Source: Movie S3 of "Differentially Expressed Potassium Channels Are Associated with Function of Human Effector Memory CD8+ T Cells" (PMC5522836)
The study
The authors sort effector memory CD8+ T cells from the blood of healthy people into two subsets, with high or low IL-7 receptor alpha (IL-7Rα), and compare their potassium channels (Kv1.3 and KCa3.1), proliferation, cytokine production and motility.

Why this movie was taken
It belongs to a set of four covering both subsets, each on a surface coated with ICAM-1 alone or with ICAM-1 plus the chemokine SDF-1α. This one should show IL-7Rα-high cells on ICAM-1 plus SDF-1α. ICAM-1 binds the integrin LFA-1 on T cells. Unless otherwise noted, cells were freshly sorted, without T cell receptor stimulation, and placed on a flat coated polymer surface for 1 h before filming, in medium with 1% agarose to limit convection. Differential interference contrast, 40× objective, 37°C, no fluorescent marker; one panel. Per the methods, one frame every 15 s for 10 min, which fits the 41 frames.

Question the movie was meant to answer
Do these cells change shape or move on this surface, and if so, how and how far?

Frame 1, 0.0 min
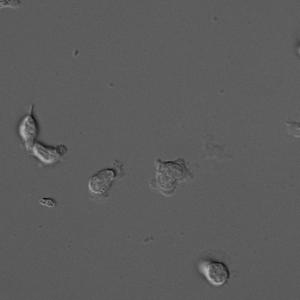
These are human effector memory CD8+ T cells, expected to be the IL-7Rα-high subset, resting on ICAM-1 plus SDF-1α without antigen stimulation. In T cells generally, SDF-1α signals through CXCR4 to raise LFA-1's grip on ICAM-1 and to polarize the cell. Rac-driven actin polymerization pushes a thin lamellipodium forward, while RhoA and myosin II squeeze the rear, or uropod, and help it detach. Kv1.3 and KCa3.1 keep the membrane negative and so sustain calcium entry, and KCa3.1 has been linked to T cell motility. The movie asks whether these cues turn adhesion into crawling.

After an hour on the surface, the cells are already in different states. Two touching cells are elongated: one carries a thin process at the end away from its neighbour, perhaps a retraction fibre or stretched tail, and the other ends in a small knob that could be a uropod or a bleb. The two cells near the middle are flatter, with thin, ruffled margins that suggest actin-driven spreading on ICAM-1, more extensive in one than the other. A separate cell stays rounded with a blurred bulge, probably partly raised off the surface. Polarity is therefore present, but one frame cannot show which end leads or whether any cell is travelling.

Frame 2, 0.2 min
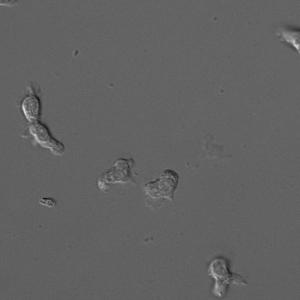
The adhesion is turning into crawling: within one 15 s interval several cells move and reshape while the debris on the surface stays put, so this is active motility and not drift. The touching pair travels together, the front cell by most of a body length. Its thin process advances past its earlier position and stays ahead, so it is a leading protrusion and not the retraction fibre or tail suggested before. The second cell's body follows while its knobbed end lags and the cell stretches, which fits a uropod still anchored, probably by LFA-1 on ICAM-1, until myosin II pulls it free.

The nearer middle cell moves into the region it had been ruffling and draws out a narrow tail. Its flatter neighbour becomes more compact and shifts toward it, with a thin margin on one side. The formerly rounded cell has extended a lobe and a thin process with little net movement, so its polarity is unsettled. Another cell enters the field. SDF-1α may encourage this, but it is probably not essential, because some cells in the companion ICAM-1-alone movie crawl too.

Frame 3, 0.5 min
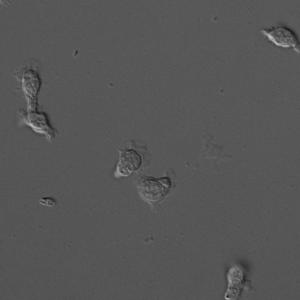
The crawling cycle is now completing at the rear as well as the front. The knobbed end of the second cell in the touching pair has pulled in and narrowed as its body advanced, supporting the uropod reading; myosin II contraction with LFA-1 release probably frees it. This cell also spreads a thin margin to one side, so it may be starting to steer away from its partner. The leading cell moves almost another body length, drawing out a neck that still touches the follower, probably its own uropod.

The nearer middle cell retracts its tail and opens a thin fan on the opposite side, while its neighbour flattens broadly and keeps a small knob at the rear. The lower cell has shifted toward its thin process, whose tip stayed put, so its polarity is less unsettled than it seemed. The cell entering the field advances pointed end first. These differing directions suggest individual motility rather than a shared gradient.

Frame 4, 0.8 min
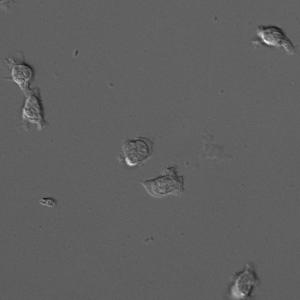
Body and rear are now catching up with the protrusions, and each cell's direction is easier to read. In the touching pair, the follower has given up its side margin and advanced behind its partner, ending up nearly in line with it, so my suggestion that it was steering away looks wrong. Competition between protrusions, with one Rac-driven front suppressing another, could explain this; contact with the leader may also guide it. The leader turns slightly and rounds up, and its neck narrows without letting go, as expected of a uropod still held by the follower or the surface.

The nearer middle cell moves into the fan it had opened, trailing a compact knob. Its neighbour reverses: after moving away from its knobbed side, it now shifts back toward it, and that side has become ruffled while the opposite corner tapers almost in place. The knobbed end has probably switched from rear to front. The recently entered cell's body fills its pointed front faster than the tip advances. The lower cell elongates and shifts modestly sideways, so its lead remains uncertain.

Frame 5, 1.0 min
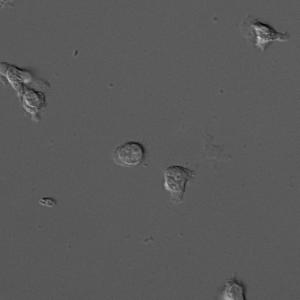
Crawling continues, but some cells are reorganizing which side leads. The pair's leader stretches out to the field edge, tethered by its neck, while a second, rounded bulge now lies at its back. The rear may be pulled two ways, by the follower and by its own contraction. The follower advances about half a body length, becoming rounder and shortening its tail. A faint sheet beside it could belong to either cell.

The nearer middle cell shifts slightly toward where its knob was, with a thin margin now on that side, so it has probably reversed by building a new actin front. Its neighbour pulls in the tapered corner, supporting that corner as a rear, but extends a new thin lobe elsewhere whose role is unclear. The recently entered cell spreads a thin front ahead of a narrowing tail. The lower cell moves partly out of the field with its narrow end trailing, finally showing its current direction.

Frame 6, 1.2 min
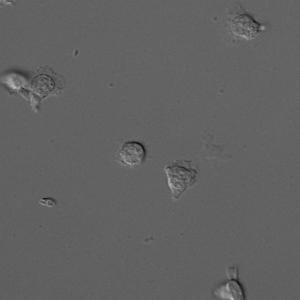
Adhesion is now being redistributed between fronts and rears. The pair's follower turns away from its partner and moves over half a body length into the area of the faint sheet, now surrounded by a wide, ruffled margin. That sheet was therefore probably its lamellipodium, and my earlier suggestion that it was steering away regains support. Its tail still lags beside the neck linking the two cells. The leader has recoiled and rounded into a blurred body, probably partly raised off the surface as its front lost adhesion and cortical tension pulled it back.

The recently entered cell travels about two-thirds of a body length and shortens its tail to a small knob, a full crawling step. The nearer middle cell rounds up and its margin shrinks, so its reversal was not sustained. Its neighbour spreads a broad front opposite the unclear lobe, which narrows into a tail. The lower cell extends its narrow end back into the field and bulges sideways, so that end was not simply trailing.

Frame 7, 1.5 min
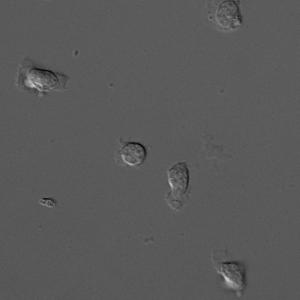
Fronts and rears are being reassigned, and that decides which cells travel. The lower cell advances about half a body length into the field behind a thin sheet at its formerly narrow end, drawing out a small tail opposite. That end is now clearly a lamellipodium, and the sideways bulge has gone. The middle neighbour does the reverse of what I suggested: its broad front collapses while the supposed tail widens and extends as a ruffled lobe. Actin assembly has probably shifted to that end, although its body has yet to follow.

The recently entered cell keeps its polarity, moving most of a body length and drawing in its rear knob. The round middle cell stays put, making only a small spike.

At the pair, the two tails have largely shortened, and only one elongated body with thin margins at both ends is distinguishable. The leader may have slid over or under the follower, or one cell may have left the field; this frame cannot tell.

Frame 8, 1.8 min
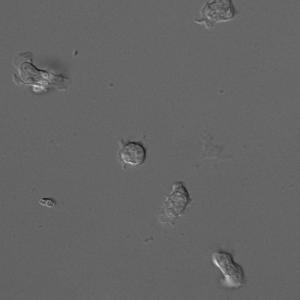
The middle neighbour's reversal is now real movement: its body travels more than half a body length into the lobe that had widened at its former tail, leaving a knob behind and putting out a new ruffled margin ahead. Actin assembly at the new front probably came first, with myosin-driven contraction then bringing up the body. The lower cell likewise fills the area of its thin sheet, and its tail has withdrawn; its waisted body may reflect uneven cortical contraction.

At the pair, the body pulls toward the field edge and spreads thin margins there, while a flat lobe stays attached at the opposite end and a bright knob bulges beside the narrowed middle. Either two overlapping cells are separating or one is stretched between competing fronts.

The recently entered cell shifts only modestly, extending a branched process as its rear knob disappears. The round cell gains fine spikes but does not travel, so protrusion alone is not enough.

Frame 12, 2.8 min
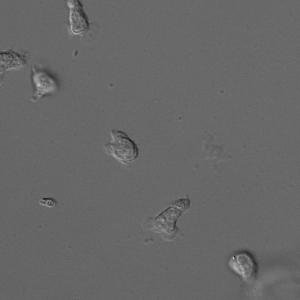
The pair now resolves into two cells: one crawls partly past the field edge, drawing out a neck that thins and parts, so the stretched body was two overlapping cells. Its near end stays at the edge, where it turns ruffled after the neck is lost. The cell left behind first appears as a blurred, rounded body over a small foot, probably peeled partly off the surface by the pull, and then sharpens and extends pointed processes as it re-adheres.

The middle neighbour keeps its new direction. Its front fan advances while a ruffled margin persists behind, stretching the body until that margin collapses into a knob, as expected when one front wins and the other end becomes a uropod.

The round middle cell finally polarizes: one spike widens into lobes and the body follows by almost half a diameter, so rounding was a pause. The lower cell bulges sideways, straightens and rounds again, ending only about half a body length away.

The recently entered cell leaves the field, while another enters along the same edge, thin margin first and knobbed rear trailing.

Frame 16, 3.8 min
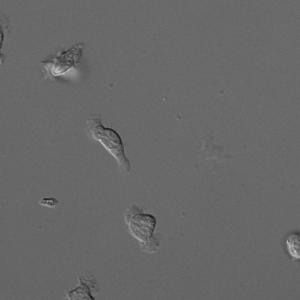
Where cells meet, adhesion decides which cell stays down. The cell left behind by the pair is touched by a thin sheet from the cell at the field edge, probably its former partner, whose near end never left view. A blurred, raised body, probably this same cell, then appears against the newcomer with the knobbed rear, and the two end up overlapping. It has probably lost footing and been pulled or climbed onto its neighbour, so the re-adhesion I described was weak or short-lived. The newcomer crawled in over a body length, trailing a tail, then stopped at contact. The edge cell largely withdraws.

The formerly round middle cell merges its lobes into one ruffled front, then elongates as the front advances and the rear stays attached: protrusion is outpacing release. Its neighbour absorbs its rear knob and travels about two-thirds of a body length, then stalls with thin margins at opposite ends, so its polarity is again contested.

The lower cell finally makes a sustained run toward the field edge, remaining compact with small processes ahead, which suggests limited adhesion. Another cell enters with a ruffled margin.

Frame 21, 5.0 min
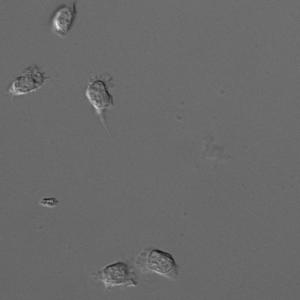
The overlapping cells separate, and a raised cell regains the surface. The blurred body emerges on the opposite side of its attached neighbour from where it had first made contact, so it was probably carried across that neighbour, although the overlap hides whether the two cells exchanged roles. It first hangs joined to the attached cell, then puts out a thin process on the far side and comes into focus. That new grip, probably LFA-1 on ICAM-1, likely lets it pull away: the link stretches into a thin, beaded strand, probably a membrane tether, and is gone once the cells stand apart. The former partner keeps ruffling where they had touched.

The formerly round middle cell now solves its release problem. Its front broadens while the stuck rear thins and shortens, then the body moves ahead of a fine tail, over a body length in all. Its neighbour's contest is briefly won by one front, moving the cell, but margins reopen at opposite sides. The ruffled entrant crawls fully in and nearly reaches it. The lower cell leaves the field.

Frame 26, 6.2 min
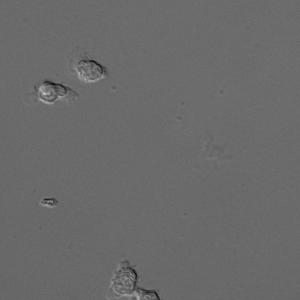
Polarity is short-lived here: cells carry out a full step, then rebuild their front elsewhere. The formerly round cell advances and bends while the tip of its thin tail stays anchored, so its rear was not yet free. Once the tail is lost, it sends a ruffled process sideways, then a broad thin fan, and its body moves back that way by more than half its length. Actin assembly has probably shifted to a new side.

The cell left after the overlapping pair separated loses its ruffled edge, briefly looks raised and blurred over a thin foot, and follows that foot. It then opens a new fan toward the turning cell, about a body length in all. Its former partner crawls out of the field.

The neighbour and the entrant touch, flatten together and slide past each other without stopping. One takes the other's place; the displaced cell slips toward the field edge, joined by a narrow neck, perhaps an adhering uropod.

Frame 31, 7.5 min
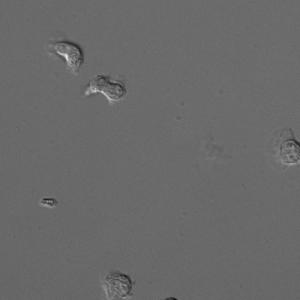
Where a new front grips decides whether a body follows or merely swings about a fixed rear. The cell that had fanned toward its turning neighbour fills that fan and stretches, its tail anchored at first and then drawn in. It then tries several fronts, including a point reaching almost to the neighbour's tail, before going into the thin sheet on another side, about one and a half body lengths in all. Actin assembly probably shifted between competing sites.

The turning cell narrows to a pointed rear, and its front end curls and blurs as if lifted off the surface. Only the rear stays sharp, so the cell seems held mainly there, until a thin margin reappears at the front and the body refocuses, about a body length away. What holds it is not visible. In activated human effector T cells, adhesion through LFA-1 is stronger at the front than at the uropod [PMC8058417], so this front probably failed to engage ICAM-1 while a residual rear attachment persisted.

The two neck-joined cells slip to the field edge, leaving one tapered tip; a broad, flat body then reoccupies that spot. It probably recoiled or reversed onto its anchored rear, though a partner could have replaced it. A new cell crawls in behind a wide lamellipodium.

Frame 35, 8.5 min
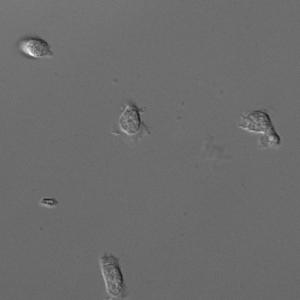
Cells that settle on one front now travel, while those holding two ends stretch or stall. The recent entrant first keeps thin sheets at opposite ends, then several processes at once. One side wins, and the cell moves over a body length with a bright knob dragged behind on a narrow neck, probably its uropod, though a thin margin persists there.

The two neighbours crawl apart, each by about a body length. One draws its old lobe down to a hooked tail, opens a broad fan to the side and moves into it. The fine spikes now around it may be retraction fibres left as that fan withdrew. The other advances quickly, but then its front recoils and blurs while its tail tip holds, so grip at the front again failed before the rear let go.

The broad cell at the field edge pushes a ruffled front inward, then stalls elongated: protrusion outran body transport.

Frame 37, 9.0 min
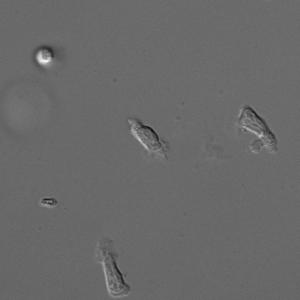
Loss of grip resets one cell while the others keep rebuilding their fronts. The cell whose front had recoiled draws in toward its held tail tip, first rounding up and then becoming a small, blurred sphere there. It has probably nearly detached or is standing on a small rear foot, with cortical tension rounding it once front adhesion failed.

The middle cell moves about two-thirds of a body length away from its narrow end, becoming elongated. Its body briefly trails a ruffled knob, which then tapers into a tail. Because the new front advances along some of its fine spikes, those were not all simply retraction fibres; some may have been exploratory filopodia.

The recent entrant barely travels: its spiked side smooths while the dragged knob widens into a lobe, with a second rounded one beside it. That end may be turning from uropod into front.

The edge cell's stall eases as its thin sheet extends and its broad rear comes fully into view.

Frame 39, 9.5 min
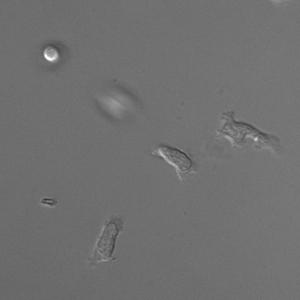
Body transport now catches up with protrusion in two cells. The edge cell fills its former front sheet and crawls fully into view, its rear advancing more than its front. It ends shorter, with a small front margin and thin corners behind, as expected when myosin-driven contraction and LFA-1 release complete a step. The middle cell keeps its polarity, travelling most of a body length with its narrow tail following, and puts out branched spikes near its front.

The cell with the dragged knob instead reopens its opposite side: rounded lobes appear there first, then spread into a broad, ruffled front. I was therefore probably wrong that its knobbed end was taking over, although a thin sheet persists there and the body stretches between them.

The rounded cell shifts slightly, then stays put without respreading, while a blurred body, probably a floating cell, drifts past it. Staying behind suggests it remains loosely tethered.

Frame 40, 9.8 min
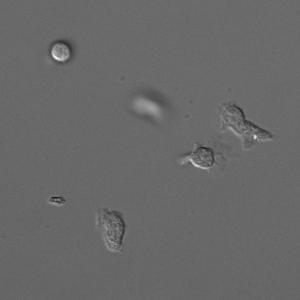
The rears are now giving way to the fronts, so three cells complete part of a step. The whole field has shifted slightly, so I judge movement against the debris. The stretched cell fills its broad ruffled front into a rounded body, while the opposite end loses its sheet and tapers inward. That supports a switch of front, probably with myosin-driven contraction at the new rear, although a thin side lobe there shows the end is not fully quiet.

The middle cell keeps its polarity, advancing about half a body length. It becomes compact, with its tail pulled along and a faint sheet ahead; its earlier branched spikes are mostly gone, so they were transient. The lower cell draws in its rear corners and widens, shifting about a quarter length as its thin margin moves to one side.

The round cell barely moves and does not spread, but sharpens, perhaps by settling closer to the surface or through a focus change. The floating cell drifts on, still fitting passive transport.

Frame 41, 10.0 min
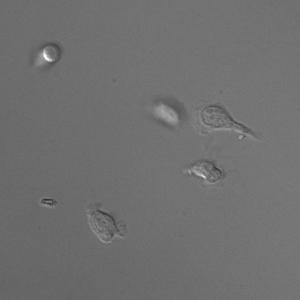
The final frame finds three cells still crawling, each at a different point in the cycle. Measured against the debris, the stretched cell completes its switch of polarity: its front advances about a third of a body width behind a thin ruffled margin, while the former sheet and side lobe collapse into a slender tail whose tip barely moves. Myosin II has probably squeezed that end into a uropod, with adhesion still holding its tip.

The middle cell travels over half a body length with its shortened tail following, so its rear is releasing well. The lower cell draws its rear forward but opens a small ruffled lobe on its flank, a possible competing front. The rounded cell stays in place with a blurred flare at its side, probably tilting on a weak hold, while the floating cell drifts on.

Over ten minutes, these cells clearly migrated, often by several body lengths but with frequent turns. In the ICAM-1-alone movie of the same subset, some cells crawl as fast, but many others stay round and in place. SDF-1α may therefore raise the share of cells that adhere and polarize more than the speed of those already crawling, although one field of each cannot establish this.

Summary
These unstimulated effector memory CD8+ T cells crawl by coupling adhesion to actin-driven protrusion. Thin fronts advance, bodies follow, and rears hold or release. The molecular roles (Rac at the front, myosin II at the rear, LFA-1 on ICAM-1) come from other work; nothing here labels them.

Crawling is evident by 0.2 min. By 1.0 min the touching pair has moved well over a body length, and the cell that entered the field leads with a thin sheet. From 1.0 to 1.8 min several cells reassign their fronts, one first rounding up and pausing. By 3.8 min that cell has repolarized and elongated. From 3.8 to 5.0 min, overlapping cells separate and a raised one regains the surface. Between 6.2 and 8.5 min, cells repeatedly turn, or recoil onto a held rear. From 8.5 to 10.0 min one cell loses its spread shape and stays round, while three others keep crawling, one after switching its leading end.

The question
Yes: these cells both change shape and move, by lamellipodial crawling with trailing, intermittently sticky rears. The 0.0 and 1.0 min frames show displacement against stationary debris; 3.8, 8.5 and 10.0 min show polarized bodies with fronts and tails. A typical 15 s step is about a quarter of a body length, and the fastest cover most of one. One cell ended about four body lengths from its start after a path roughly twice as long; another went more than five body lengths in the last 5 min by a fairly direct route.

The movie answers "whether" and "how" clearly, but "how far" only in body lengths. It has no visible scale bar, cells leave the field, and contacts blur identities. Its assignment to this condition rests on file number. In the companion ICAM-1-alone movie, some cells of the same subset crawl just as fast while many stay round and in place. SDF-1α is therefore probably not required for crawling, but may raise the share of cells that adhere and polarize. In the IL-7Rα-low movie on ICAM-1 plus SDF-1α, cells crawl too, though several stay nearly in place. Single fields cannot settle either comparison.

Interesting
1. Cells often change leading end without a visible cue (0.8, 1.2 to 1.8, 6.2, 9.0 to 10.0 min). This could reflect competing actin fronts under probably uniform SDF-1α. I am confident of the switching, unsure of the cause. Live actin and Rac reporters, with CXCR4 blockade or an SDF-1α gradient, would test it.

2. Some fronts appear to lift and recoil while the rear stays held (7.0 to 9.0 min). This is unexpected, because in activated human effector T cells LFA-1 adhesion is stronger at the front and uropods are often detached on ICAM-1 [PMC8058417]. These fronts may have failed to engage ICAM-1, or something other than LFA-1 may hold the rear. I am moderately sure of the lifting, because blur only implies height. Interference reflection microscopy with an active-LFA-1 probe would test this. A viability dye would show whether the cell that rounded up was dying.

3. Touching cells travel in line (0.2 to 0.8 min), and a beaded strand links separating cells (about 4.8 min). Contact might guide direction, or the cells may simply stick. I have low confidence from so few encounters. Tracking many contacts at different densities, with membrane dyes and LFA-1 or ICAM-1 blockade, could separate these, provided substrate adhesion is controlled for.

